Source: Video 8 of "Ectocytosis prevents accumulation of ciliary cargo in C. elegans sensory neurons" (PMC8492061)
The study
The authors use fluorescently tagged ciliary membrane proteins and live imaging to study extracellular vesicles (EVs) and ciliated sensory neurons in C. elegans hermaphrodites, including their relation to the surrounding glia.

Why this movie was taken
Other recordings used overexpressed markers; here the tetraspanin TSP-6 is tagged with red fluorescent wrmScarlet at its own gene (CRISPR knock-in), so levels are endogenous. It is expressed in several amphid neurons (ASK, ADF, ASJ, ASI, ASH, AWA, AWC). A day 1 adult was immobilised with 10 mM tetramisole and filmed by confocal microscopy in a single focal plane, one frame every 2 s; the printed clock runs 0 to 158 s. Both panels show the same head: left, wrmScarlet in inverted grey (dark = bright signal); right, wrmScarlet in magenta over a grey image of the head. Printed labels mark the AWA nerve receptive endings (NREs), the channel cilia (orange bracket) and a region beyond them labelled EVs; an arrowhead marks the cilia tip. Scale bar 5 µm.

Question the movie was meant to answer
How does endogenous TSP-6-wrmScarlet signal at and around the amphid cilia behave over time?

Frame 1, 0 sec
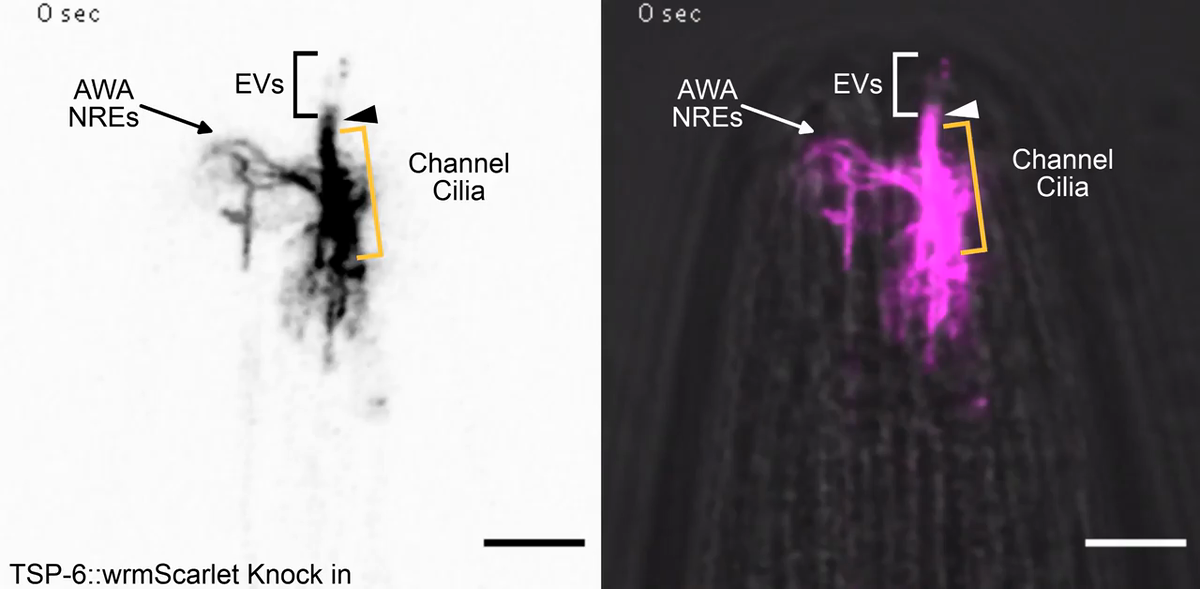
The amphid is the worm's main head chemosensory organ: dendrites of sensory neurons end in cilia wrapped by two glia, a sheath and a socket. Channel cilia, including those of ASK, ADF, ASJ, ASI and ASH, run as a bundle through a glia-lined pore that opens to the outside, whereas AWA's cilium branches within the sheath glia. Intraflagellar transport and vesicle traffic from the periciliary membrane at the ciliary base supply these membranes. In other C. elegans ciliated neurons, surplus ciliary membrane and cargo leave as EVs, some of which reach the environment. TSP-6, a membrane-spanning tetraspanin, should travel with any membrane that buds off, so the knock-in tests whether shedding occurs at endogenous levels.

At time zero, TSP-6 is already loaded into the cilia: the channel bundle is densely labelled up to its tip, and AWA's thin branches arch away from it. Patchier label behind the bundle probably marks periciliary membranes and distal dendrites, while the dendrites further back are nearly empty, so the protein is concentrated at the sensory endings. Just beyond the tip, faint puncta sit in the labelled EV region, consistent with vesicles already released into the pore; one frame cannot show when or from which neuron. The glia are unlabelled, so a small isolated spot behind the cilia cannot be assigned to them.

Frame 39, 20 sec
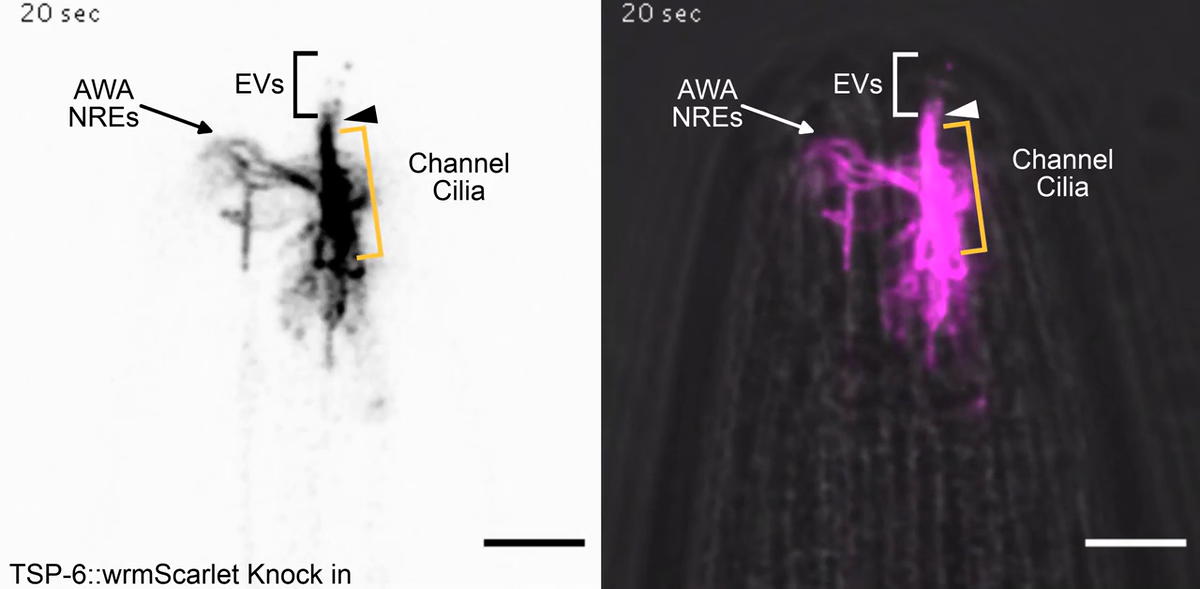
The channel cilia begin to push TSP-6-bearing membrane out at their tip. At first a broad cap of weaker label sits on the bundle; from about 14 s one corner of it rounds into a knob, which by 20 s has crept about 0.2 µm forward and is still joined to the cap. This fits an ectosome budding from a ciliary tip, though which cilium in the bundle owns it cannot be told.

Particles beyond the tip are separate from the cilia and behave in two ways. The most distal stays within about 0.5 µm of one place for all 20 s, far less than a small vesicle in open fluid should wander, so it is probably slowed, perhaps by the matrix known to fill the amphid lumen (PMC3965213) or by a tether. Another appears up to 1.5 µm to the side of the bundle from 4 s and is gone by 12 s; it may have drifted or left this single plane.

Behind the bundle, patchy label shifts between strands and small rounded outlines, suggesting mobile periciliary membrane; whether it lies in neurons or glia cannot be told. AWA's branches stay essentially unchanged, so any loss of TSP-6 is small beside the ciliary pool.

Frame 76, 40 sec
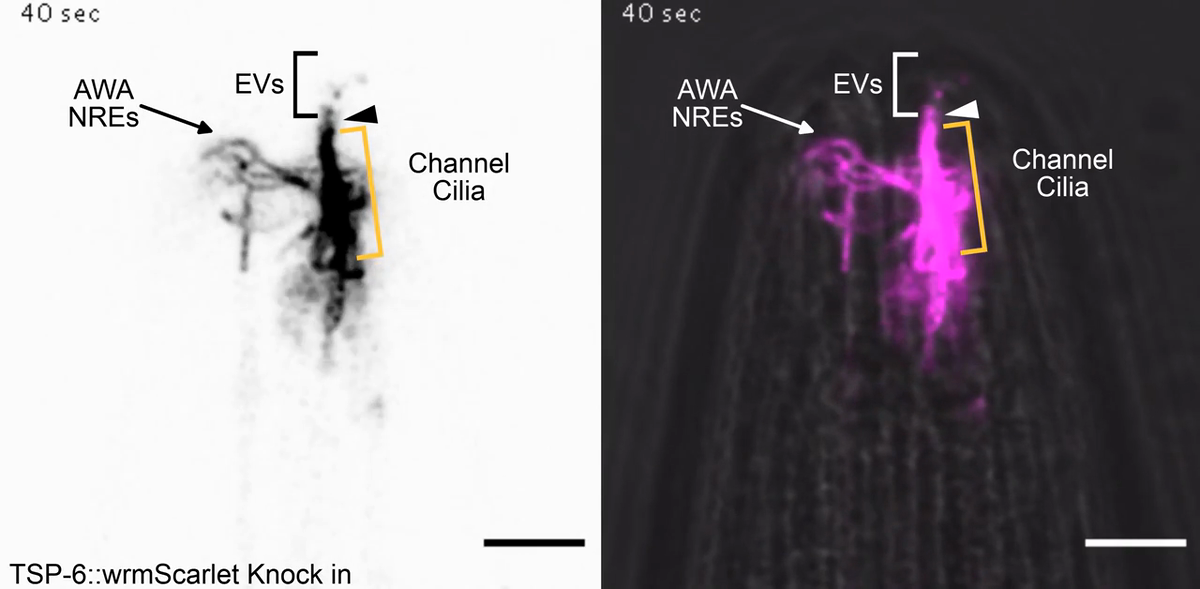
A channel cilium now sheds its bud. The TSP-6-rich knob at the corner of the tip begins to separate at about 24 s; the gap behind it deepens until, by 36 s, signal there is only about a quarter of the knob's own. By 40 s it sits roughly 0.4 µm farther out than at 20 s. Growth at the tip, narrowing of the link and then outward travel of one compact body are what ectosome release would produce, here with TSP-6 at its endogenous level. A tether too thin to resolve could still hold it.

The bundle soon forms a second bead: from about 30 s label at the tip gathers into a rounded spot with a paler neck behind it. This is probably another bud, or membrane collecting where intraflagellar transport turns around.

The most distal particle keeps its place until 34 s, then is replaced within 2 s by a fainter blur about 0.7 µm to the side, which strays farther by 40 s. A held vesicle may have come loose, but identity across that step is not certain.

Near the ciliary bases, rounded outlines give way to a more diffuse patch. AWA's branches keep their layout; their crisper, slightly beaded look may only be a small focus change.

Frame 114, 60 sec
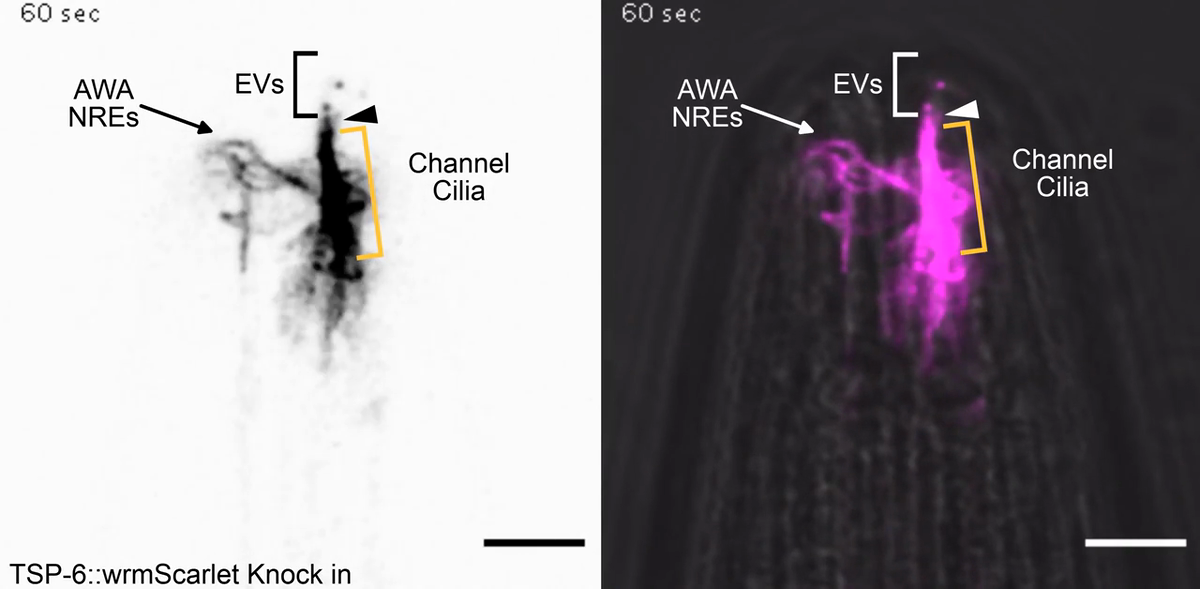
The newly shed particle travels on and then stops. It covers a further 0.4 to 0.5 µm between 40 and 50 s, then stays within about 0.1 µm of one spot, just over 1 µm beyond the tip bead, to 60 s. It brightens as it settles, probably by coming better into focus. In all it has moved about 1 µm since it rounded up on the tip. Outward travel followed by arrest does not look like free diffusion; the particle is probably carried or pushed outward and then caught by matrix, a narrow part of the pore or a tether.

At the tip, the second bead advances about 0.25 µm and by 58 to 60 s stands as a rounded knob on a paler neck. This is the form the first bud took before it left, though no gap opens yet. Fainter particles come and go to the side.

Behind the bundle, the diffuse patch reorganises into strands and small rounded outlines, supporting continued membrane movement near the ciliary bases, although slight focus drift may contribute. AWA's branches keep their layout.

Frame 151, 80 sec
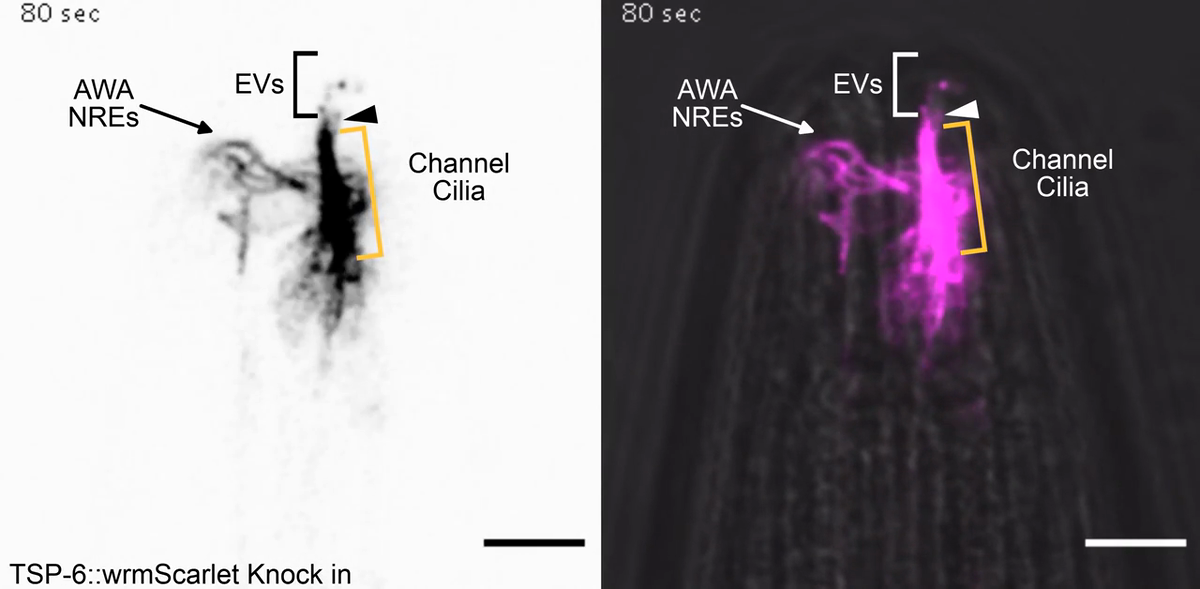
The second bead at the channel cilia tip collapses, and a small piece of it appears to leave. The bead stays distinct to about 68 s, weakens by 70 s and is a low cap at 72 s. From about 76 s a faint TSP-6 speck lies roughly 0.5 µm ahead of the cap, and by 80 s about 0.7 µm ahead, moving outward. The speck is well under half as bright as the bead, while a reduced spot remains at the tip, so the cilia probably shed part of this membrane and kept, drew back or lost from focus the rest. The moment of scission is not resolved.

The first particle has shifted only about 0.1 µm since 60 s, which strengthens the case that it is held, while fainter ones around it come and go.

Near the ciliary bases, small TSP-6-rich spots and outlines keep rearranging. The channel bundle and AWA's branches hold their layout and dim only slowly, as bleaching or slight defocus would cause, so shedding still draws little from the ciliary pool.

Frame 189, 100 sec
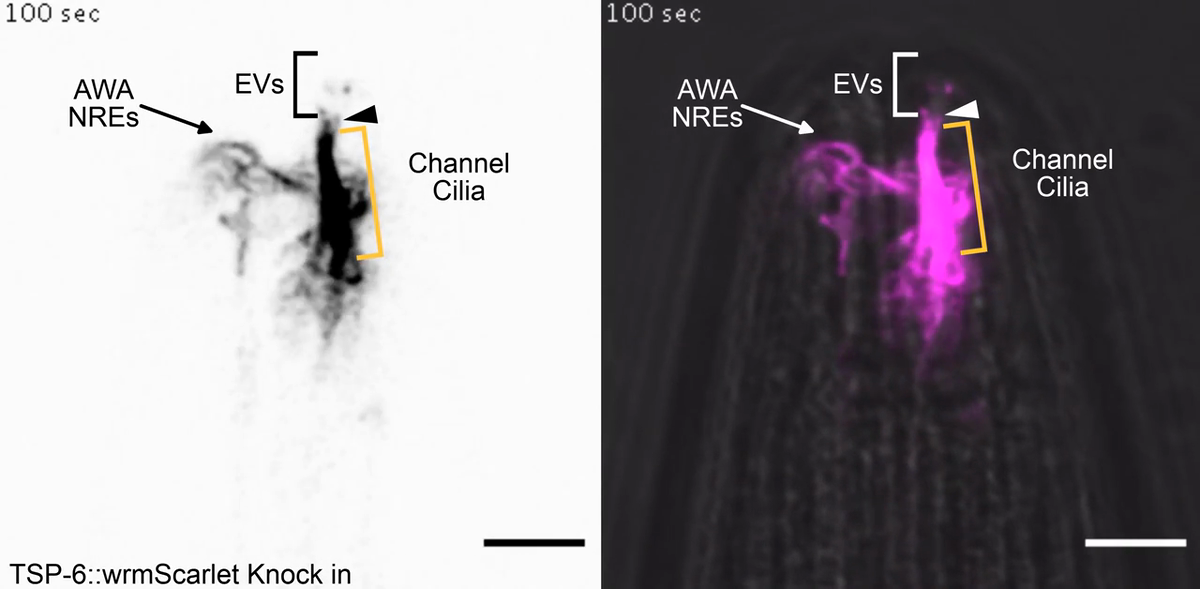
The dendrites are supplying the cilia while the tip sheds. At 88 s a TSP-6-bearing particle enters view well behind the cilia, runs forward along a straight path for about 6.7 µm, and is last seen at 94 s about 2 µm short of the labelled bases. Its mean speed, about 1.1 µm/s, and straight course imply motor-driven transport, probably by dynein along a dendrite. In C. elegans chemosensory dendrites the channel OCR-2 likewise moves by directed transport toward the periciliary compartment (PMC9300729). Its direction is opposite to material being carried away by the sheath glia.

At the other end, the faint piece that left the tip moves another 0.4 µm by 88 s and then halts beside the first particle, at nearly the same distance from the cilia. Two particles stopping there hints at a shared barrier, such as matrix. The newcomer then fades, and the first particle weakens. The tip keeps only a thin, two-pronged cap, with no new bead.

Beside the ciliary bases, a dense TSP-6 spot persists and by 92 to 100 s looks more like a small hook, perhaps folded periciliary membrane. AWA's arch stays sharp while its stalk softens, probably from focus.

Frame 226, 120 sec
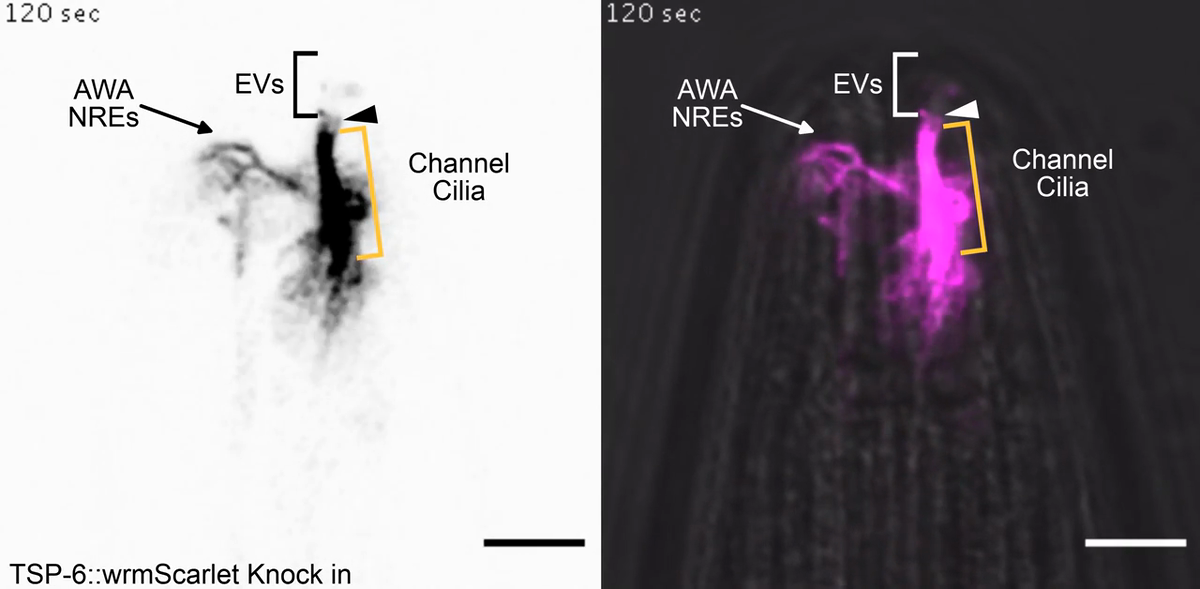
The first shed particle is still held beyond the cilia tip but is slipping in and out of the focal plane. It drifts sideways by only about 0.2 to 0.3 µm from 100 to 120 s. It is compact at 106, 114 and 118 s and blurred at 112, 116 and 120 s, so its faintness at 120 s does not mean rupture or escape. AWA supports a focal cause: its arch keeps its brightness while its stalk has faded to about half its starting level, which uniform bleaching would not do. The labelled endings have also slid a few tenths of a micron back relative to the head behind them since the start, so small shifts of particles should not be overread.

The channel cilia keep a thin cap with two prongs, with no distinct new bead and no visible release. The second, fainter particle dwindles to a trace.

Nearer the base, the dense TSP-6 spot beside the bundle stays in nearly the same place, so it is a lasting structure even though its hooked outline changes. The bulge alongside the channel bundle shows a paler centre, perhaps a membrane loop or large vesicle; whether neuron or glia holds it is unresolved.

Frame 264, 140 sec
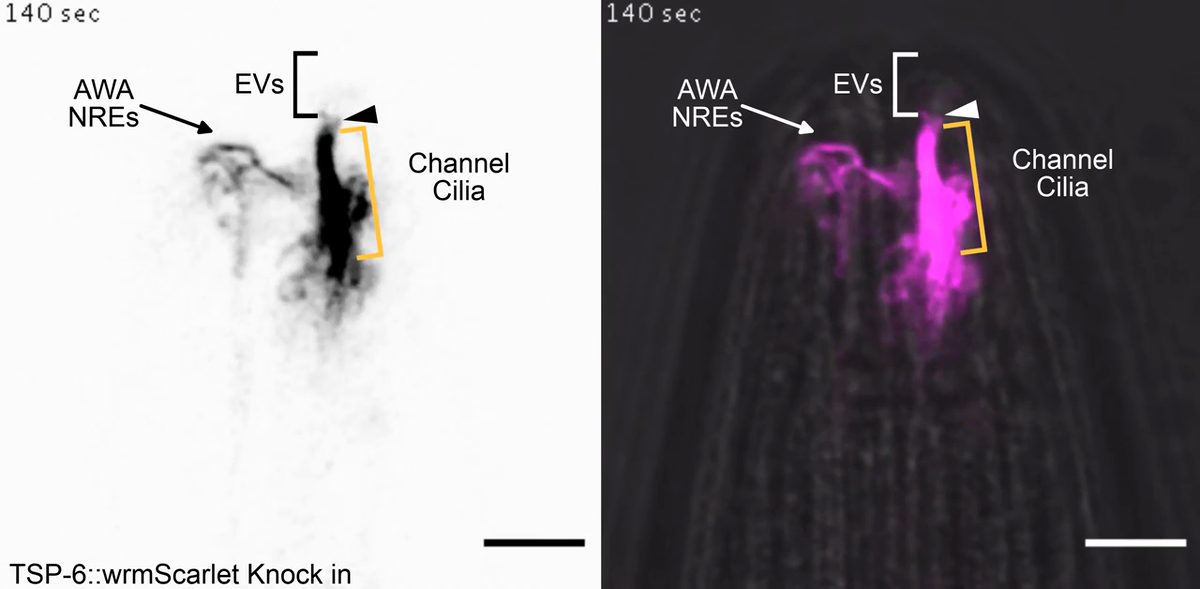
The held particle passes out of view while TSP-6-rich membrane gathers again at the channel cilia tip. The particle can be followed on and off from 122 to 134 s, its position changing in small steps from where it sat at 120 s, so it is probably the same vesicle moving through the focal plane. From 136 s only haze remains there. Loss from the plane, slow escape and bleaching cannot be separated.

One prong of the tip cap, on the side of the bundle where the first bud arose, swells into a small rounded bead at 130, 134 and 138 s and looks weaker in between. This may be an early bud, or membrane shifting in depth; nothing detaches.

Near the ciliary bases, TSP-6-rich membrane again shifts from diffuse strands to curved, rounded outlines, clearest at 140 s. The bulge beside the channel bundle persists but gains a lobed outline, suggesting folded membrane or clustered vesicles, in neuron or glia. AWA's arch holds while its stalk and side branch fade further, probably because they are leaving the focal plane.

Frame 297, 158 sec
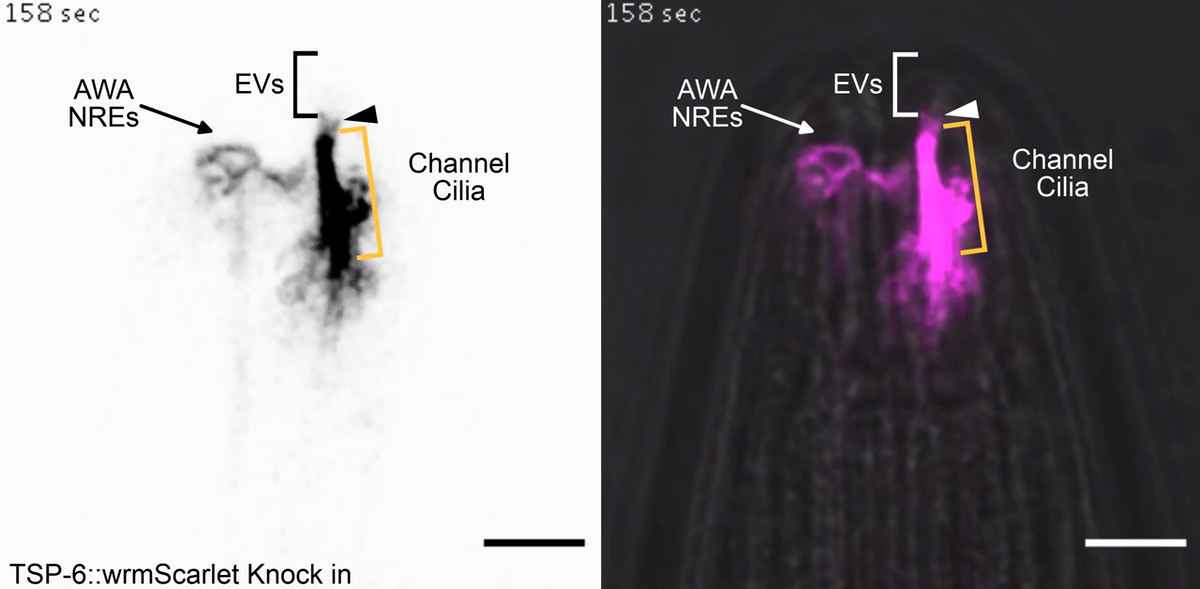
The amphid cilia end the recording still loaded with TSP-6 and still handling membrane at both ends. At the tip, one prong again rounds into a bead at about 144 to 146 s, then flattens, leaving a faint, broad cap by 158 s; no bud separates. Only weak haze remains beyond the tip, so this interval adds no release, though focal drift could hide one.

The clearest activity is near the ciliary bases, where a rounded outline roughly 1 µm across recurs in nearly the same place from 140 to 158 s, deforming and blurring between frames. A pale centre inside a TSP-6-rich rim suggests a folded periciliary membrane or a large membrane-bound compartment. Its size matches the large basal ectosomes of about 1 µm that another movie of this study shows leaving the ASER periciliary compartment, but no scission is seen here. Material captured by sheath glia is possible, yet unlabelled glia leave this untested.

The bulge beside the channel bundle keeps a looped outline next to a dense spot. AWA's arch persists while its stalk nearly disappears, a mismatch that points to focus rather than loss of the cilium. The channel bundle stays densely labelled.

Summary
Amphid sensory neurons concentrate TSP-6 in their ciliary and periciliary membranes, which vesicle traffic and intraflagellar transport are known to supply. Known work also shows that cilia of amphid neurons produce tetraspanin-marked EVs that reach the environment or are engulfed by sheath glia (PMC12675366). Here, endogenous TSP-6 fills the channel cilia and AWA's branches from 0 s, with particles already beyond the tip. A knob rounds up at the tip from about 14 s, separates between 24 and 36 s, travels about 1 µm outward by 50 s and then stops. It drifts only slowly until it leaves view after 134 s. A second bead grows from about 30 s and collapses at 70 to 72 s; a faint piece then moves outward from 76 s and halts beside the first by 88 s. From 88 to 94 s a TSP-6 particle runs toward the cilia, probably in a dendrite, at about 1.1 µm/s. Behind the cilia, labelled membrane keeps reorganising, and a rounded outline about 1 µm across recurs from 140 to 158 s. AWA's arch persists while its stalk fades, probably through focal drift.

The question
Endogenous TSP-6 stays concentrated in the cilia, and small amounts leave from their tips. One bud is followed from growth at the tip (14 to 20 s) through separation (24 to 36 s) to arrest just over 1 µm away (50 s). A second, weaker event follows the collapse of the tip bead (70 to 88 s), with only part of its label leaving. Shedding therefore does not require overexpression. The bundle stays densely labelled, so each event costs it little. The movie does not identify the source neuron, give a reliable release rate from two events in one animal, or show final escape to the outside or uptake by glia. A possible new bead at 130 to 146 s is not seen to detach, and the emptier region ahead of the tip after 136 s may partly reflect focal drift.

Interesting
First, the two shed particles stop at nearly the same distance from the tip, and the first then drifts only about 1 µm in 80 s. The matrix known to fill the amphid lumen (PMC3965213), a narrow pore or a thin tether may hold them. I am confident of the restricted movement, not of its cause. Fast volumetric tracking with matrix perturbation and electron microscopy could test this.

Second, a TSP-6 particle moves 6.7 µm forward in 6 s, a speed suited to motor transport; the channel OCR-2 also moves toward the cilium by directed transport in chemosensory dendrites (PMC9300729). I am confident of the direction and speed, less of the dendrite and motor. Supply and shedding appear to run together, and a single-neuron label imaged faster could compare their rates.

Third, rounded TSP-6-rimmed outlines recur behind the cilia, clearest from 140 to 158 s, and a bulge beside the channel bundle is looped. These could be folded periciliary membrane, large basal ectosomes forming, or material captured by glia. I am confident the membrane is mobile, not whose it is. Neuron-specific TSP-6 with a glial membrane marker would assign it.

